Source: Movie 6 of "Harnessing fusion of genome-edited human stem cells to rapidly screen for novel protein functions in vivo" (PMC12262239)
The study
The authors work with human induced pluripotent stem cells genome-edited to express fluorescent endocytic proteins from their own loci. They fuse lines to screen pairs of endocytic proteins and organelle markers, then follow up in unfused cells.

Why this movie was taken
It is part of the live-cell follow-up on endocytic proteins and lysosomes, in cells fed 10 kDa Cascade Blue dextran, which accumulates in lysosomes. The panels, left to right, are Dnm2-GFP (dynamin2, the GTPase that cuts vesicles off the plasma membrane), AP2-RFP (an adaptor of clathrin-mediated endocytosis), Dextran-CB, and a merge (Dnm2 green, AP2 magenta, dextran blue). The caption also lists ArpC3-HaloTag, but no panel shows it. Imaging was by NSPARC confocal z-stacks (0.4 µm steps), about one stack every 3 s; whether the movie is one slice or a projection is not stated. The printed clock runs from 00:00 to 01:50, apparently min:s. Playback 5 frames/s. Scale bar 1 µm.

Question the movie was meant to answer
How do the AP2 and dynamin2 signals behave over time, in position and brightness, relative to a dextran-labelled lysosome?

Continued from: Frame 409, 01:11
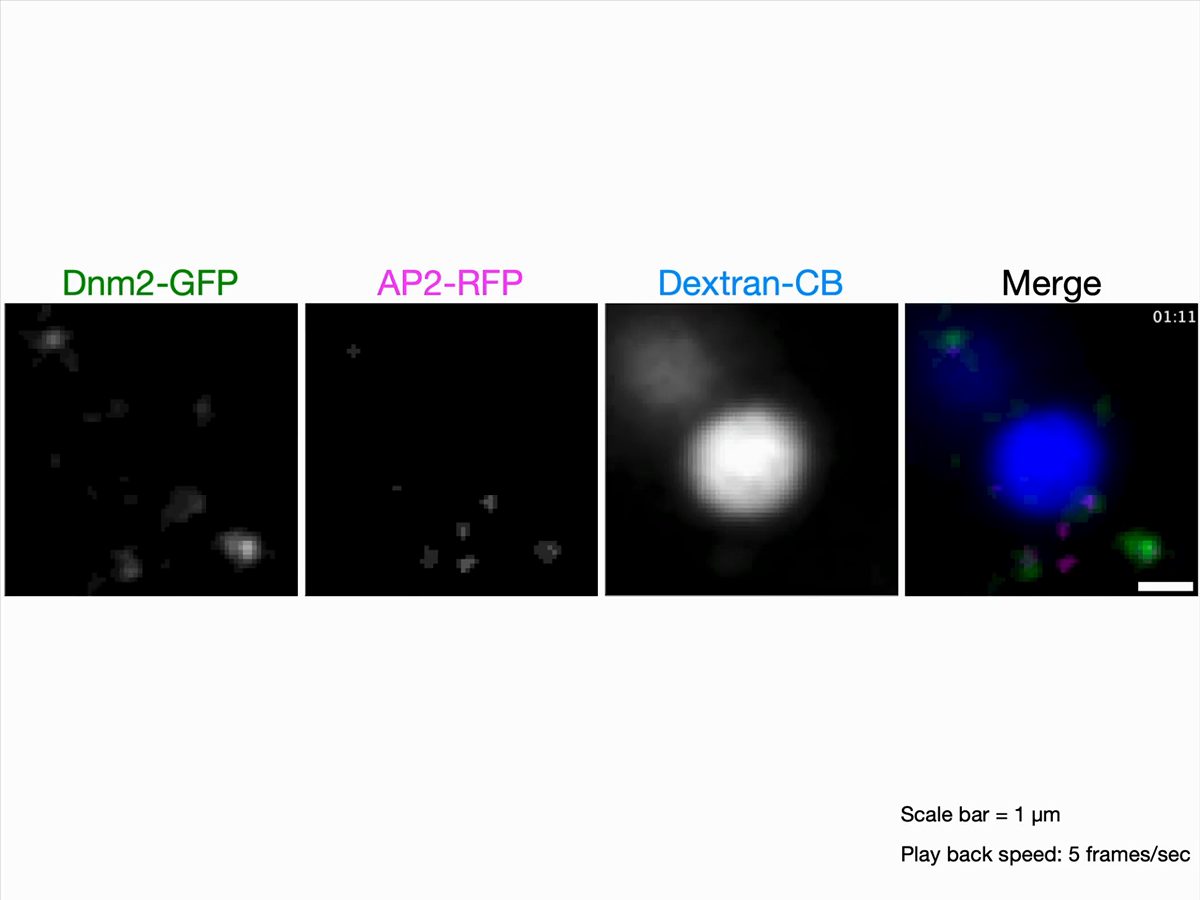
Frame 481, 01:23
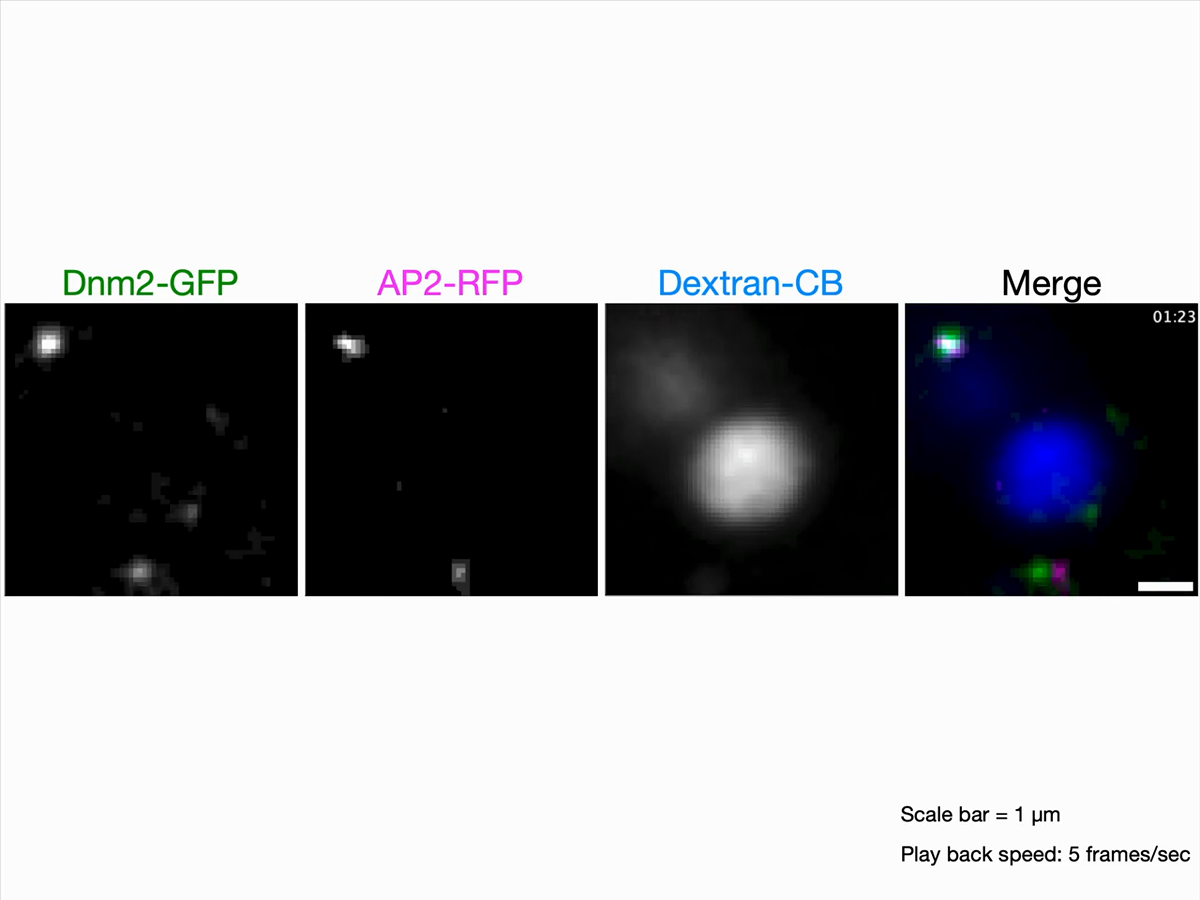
AP2 returns to the distant structure, so its loss at 01:11 did not mark the end of a single pit. Faint AP2 is back by 01:12 and clearer at 01:13, dynamin2 peaks at 01:15, AP2 is bright at 01:17 and 01:19, both are weak from 01:20 to 01:22, and both are bright at 01:23. Coats rarely disassemble and rebuild within seconds, so a persistent or clustered site moving through focus is likelier than repeated full scission cycles.

At the lysosome's margin, the two proteins overlap from 01:12 to 01:17, with AP2 brightest at 01:17; AP2 then fades until only weak dynamin2 remains at 01:23. This dynamin2 follows the lysosome's further drift of about 0.2 µm, strengthening the case for association, but AP2 has vanished and returned here before. On the lysosome's other side the second, AP2-poor dynamin2 spot persists through the whole interval, brightest at 01:22, also at a steady distance.

The older AP2 assembly stretches toward the margin at 01:19, brightens at 01:21, then shrinks beside, not beneath, dynamin2. A faint dextran patch nearby shifts away from that dynamin2, but no tubule links it to the lysosome. The outermost dynamin2 structure fades to diffuse traces.

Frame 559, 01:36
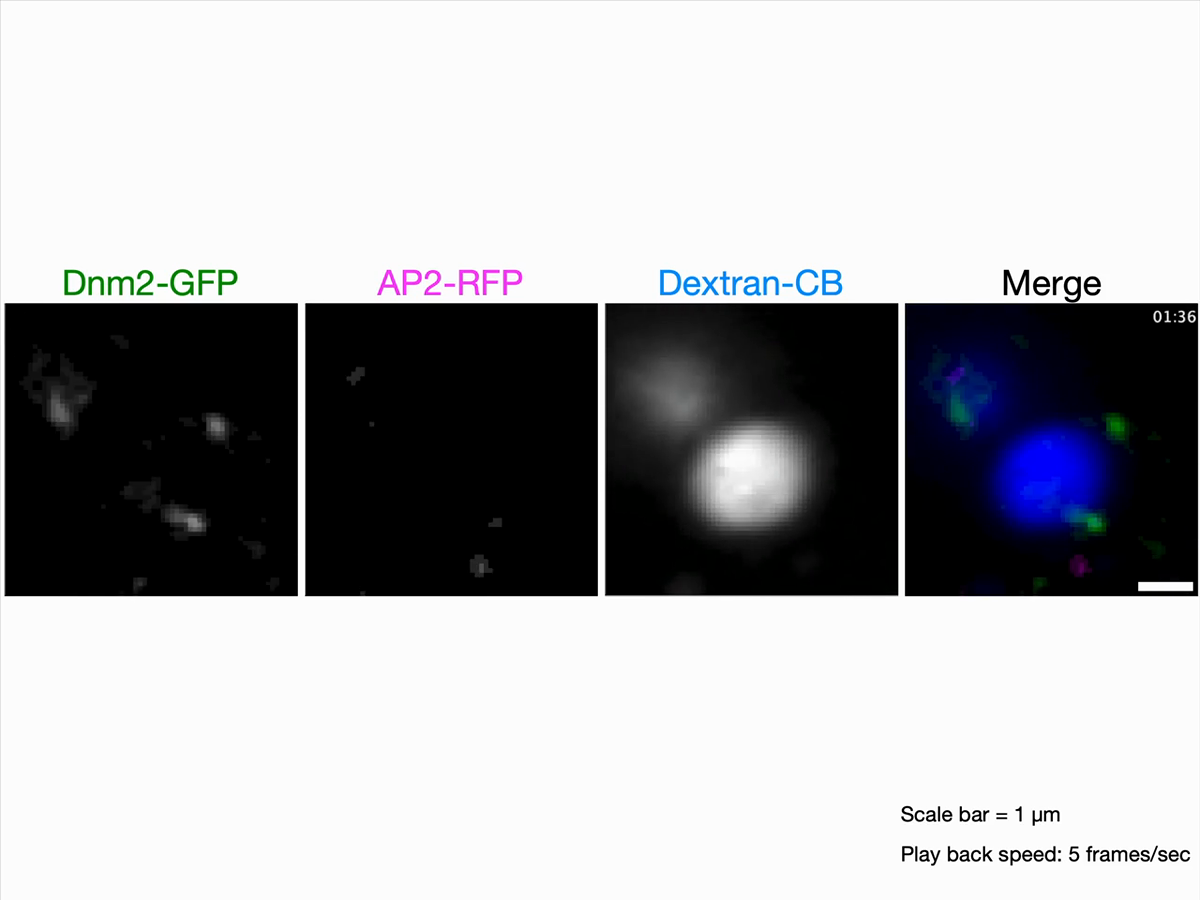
The distant site now looks like several coated membranes moving around a second dextran compartment, which fits a mobile cluster better than one fixed pit. At 01:26 a second spot, already rich in both proteins, appears about 1.3 µm from the original. One second is too short for coat assembly, so it probably moved into the imaged volume. A bright spot lies about 0.6 µm farther in at 01:30, probably the same one. Both proteins are bright in it again at 01:35, yet by 01:36 AP2 is a trace and dynamin2 is diffuse over the dextran haze, though overlap does not prove contact.

At the lysosome's margin, dynamin2 is present in every second. AP2 rejoins it from 01:24, peaks at 01:27 and fades by 01:29, and dynamin2 is strongest at 01:31, ending as a stretched patch at 01:36 over an AP2 speck. Because dynamin2 was there before the AP2 peak, this is a shift in balance rather than a fresh adaptor-then-dynamin sequence, and without a dextran tubule scission remains unproven.

Dynamin2 beside the older AP2 assembly has nearly gone while dim AP2 persists. Across the lysosome, the long-standing dynamin2 spot brightens at 01:36 just outside the dextran, without detectable AP2 there.

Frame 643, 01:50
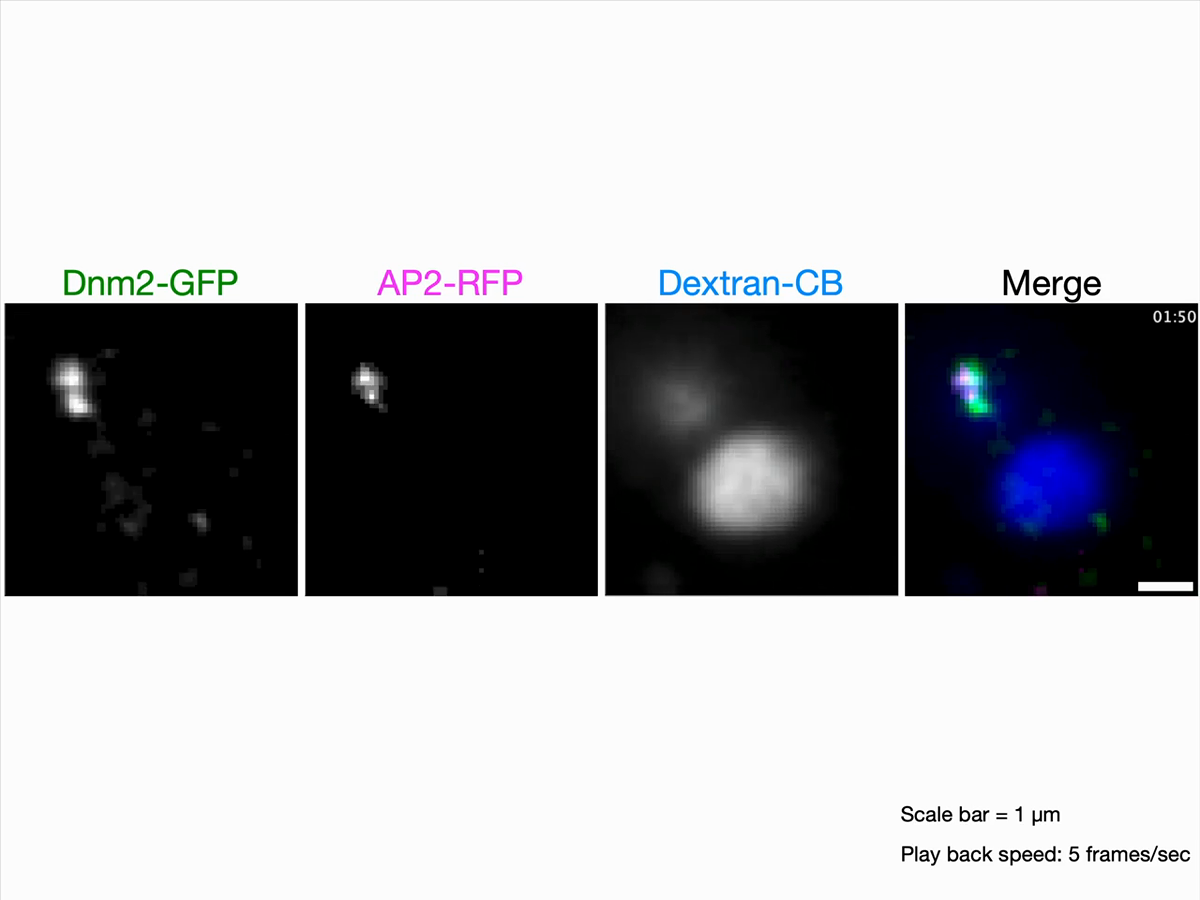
As the second dextran compartment comes closer to the large lysosome, dynamin2 and AP2 also appear on the lysosome's face toward it. Weak dynamin2 is there in most seconds from 01:40 to 01:47, AP2 joins strongly at 01:44, and at 01:41 and 01:47 a thin line of dynamin2 reaches back toward the distant site. A membrane tubule, or vesicles lined up in the gap, would look like this; the dextran glows overlap there, so neither a connection nor scission can be read from them.

The distant AP2–dynamin2 site recovers, so its weak phase at 01:36 was not a final loss. AP2 returns as a small arc by 01:38 and fluctuates. From 01:46 to 01:50 both proteins brighten and end as two dynamin2 lobes about 0.5 µm apart, with AP2 on both but brighter on the one farther from the large lysosome. The other lobe borders the second compartment. Neighbouring coated membranes moving into focus would do this, although real recruitment may contribute.

At the original margin site dynamin2 is weakest at 01:43, both proteins are strong at 01:44, and weak dynamin2 remains without AP2 at 01:50. The older AP2 assembly fluctuates until 01:49, then drops to specks. Dynamin2 on the lysosome's other side fades to traces after 01:42.

The large lysosome stays round, with no visible dextran tubule or fragment, so the encounters beside it do not show that its membrane is cut.

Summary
AP2 gathers clathrin on PI(4,5)P2-rich membrane, dynamin2 usually arrives late to cut the neck, and dextran ends up in lysosomes. Here both proteins form changing assemblies around one large dextran-filled lysosome. From 00:00 an AP2 cluster about 1 µm beyond its edge, with little dynamin2, keeps regrouping and slowly weakens. The lysosome's margin is touched briefly at 00:27–00:28 and again from 00:34. From 00:45 to 01:50 dynamin2 is detected at that one place in every second, with AP2 joining and leaving. A distant site near a second, dimmer dextran compartment holds both proteins at 00:00. It flickers, nearly losing AP2 at 01:11 and regaining it within 2 s, is joined by a second spot at 01:26, and ends as two lobes, as expected for a cluster or reused site rather than a single pit.

The lysosome drifts about 1.3 µm and the second compartment farther in the same general direction, so part of the motion is probably whole-cell or stage drift, but the two also come at least 0.3 µm closer together. The lysosome forms no visible tubule.

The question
Partly answered. Position is the clear part: the proteins do not coat the lysosome but form a small patch at one point on its margin. From 00:44 to 01:50 that patch varies by only about 0.05 µm relative to the lysosome while the lysosome itself moves 0.7–0.9 µm. The older AP2 assembly wanders two to four times more. In the authors' companion movie of a "visitor", dynamin2 meets a lysosome and later lies well away from it. The patch here therefore behaves like a resident, although shared drift explains some of its following. Brightness rises and falls within seconds. AP2 sometimes leads dynamin2 (00:27–00:28) and sometimes follows it (00:45–00:51), with no reliable order overall. The movie cannot show whether either protein sits on lysosomal membrane or cuts it. A coated membrane held against the lysosome, or plasma-membrane pits above or below it, remain possible, especially if this is a projection.

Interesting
First, dynamin2 stays at the margin when AP2 drops out (00:52–00:53, 01:10, 01:23, 01:50). It could act on membrane that has shed its adaptor, or with actin. Confidence is moderate that dynamin2 is the steadier protein, low on why. Volumetric imaging with clathrin and the unseen ArpC3, and acute dynamin inhibition, would test this.

Second, as the two dextran compartments draw closer, both proteins appear on the lysosome's facing side (01:40–01:47, AP2 clearest at 01:44), once with a dynamin2 line toward the distant site. This could be a tubule or vesicles in the gap. Confidence that the signal is real is moderate, that it is a connection low. A LAMP1 membrane marker or correlative electron microscopy would decide.

Third, the distant site keeps regaining both proteins within seconds. A clathrin plaque, a hotspot or clustered coated endosomes would fit; I am fairly confident it is not one ordinary pit. Coated structures can outlast a scission event [PMC3062526], so regained signal does not exclude earlier scission. A plasma-membrane marker with TIRF would help.

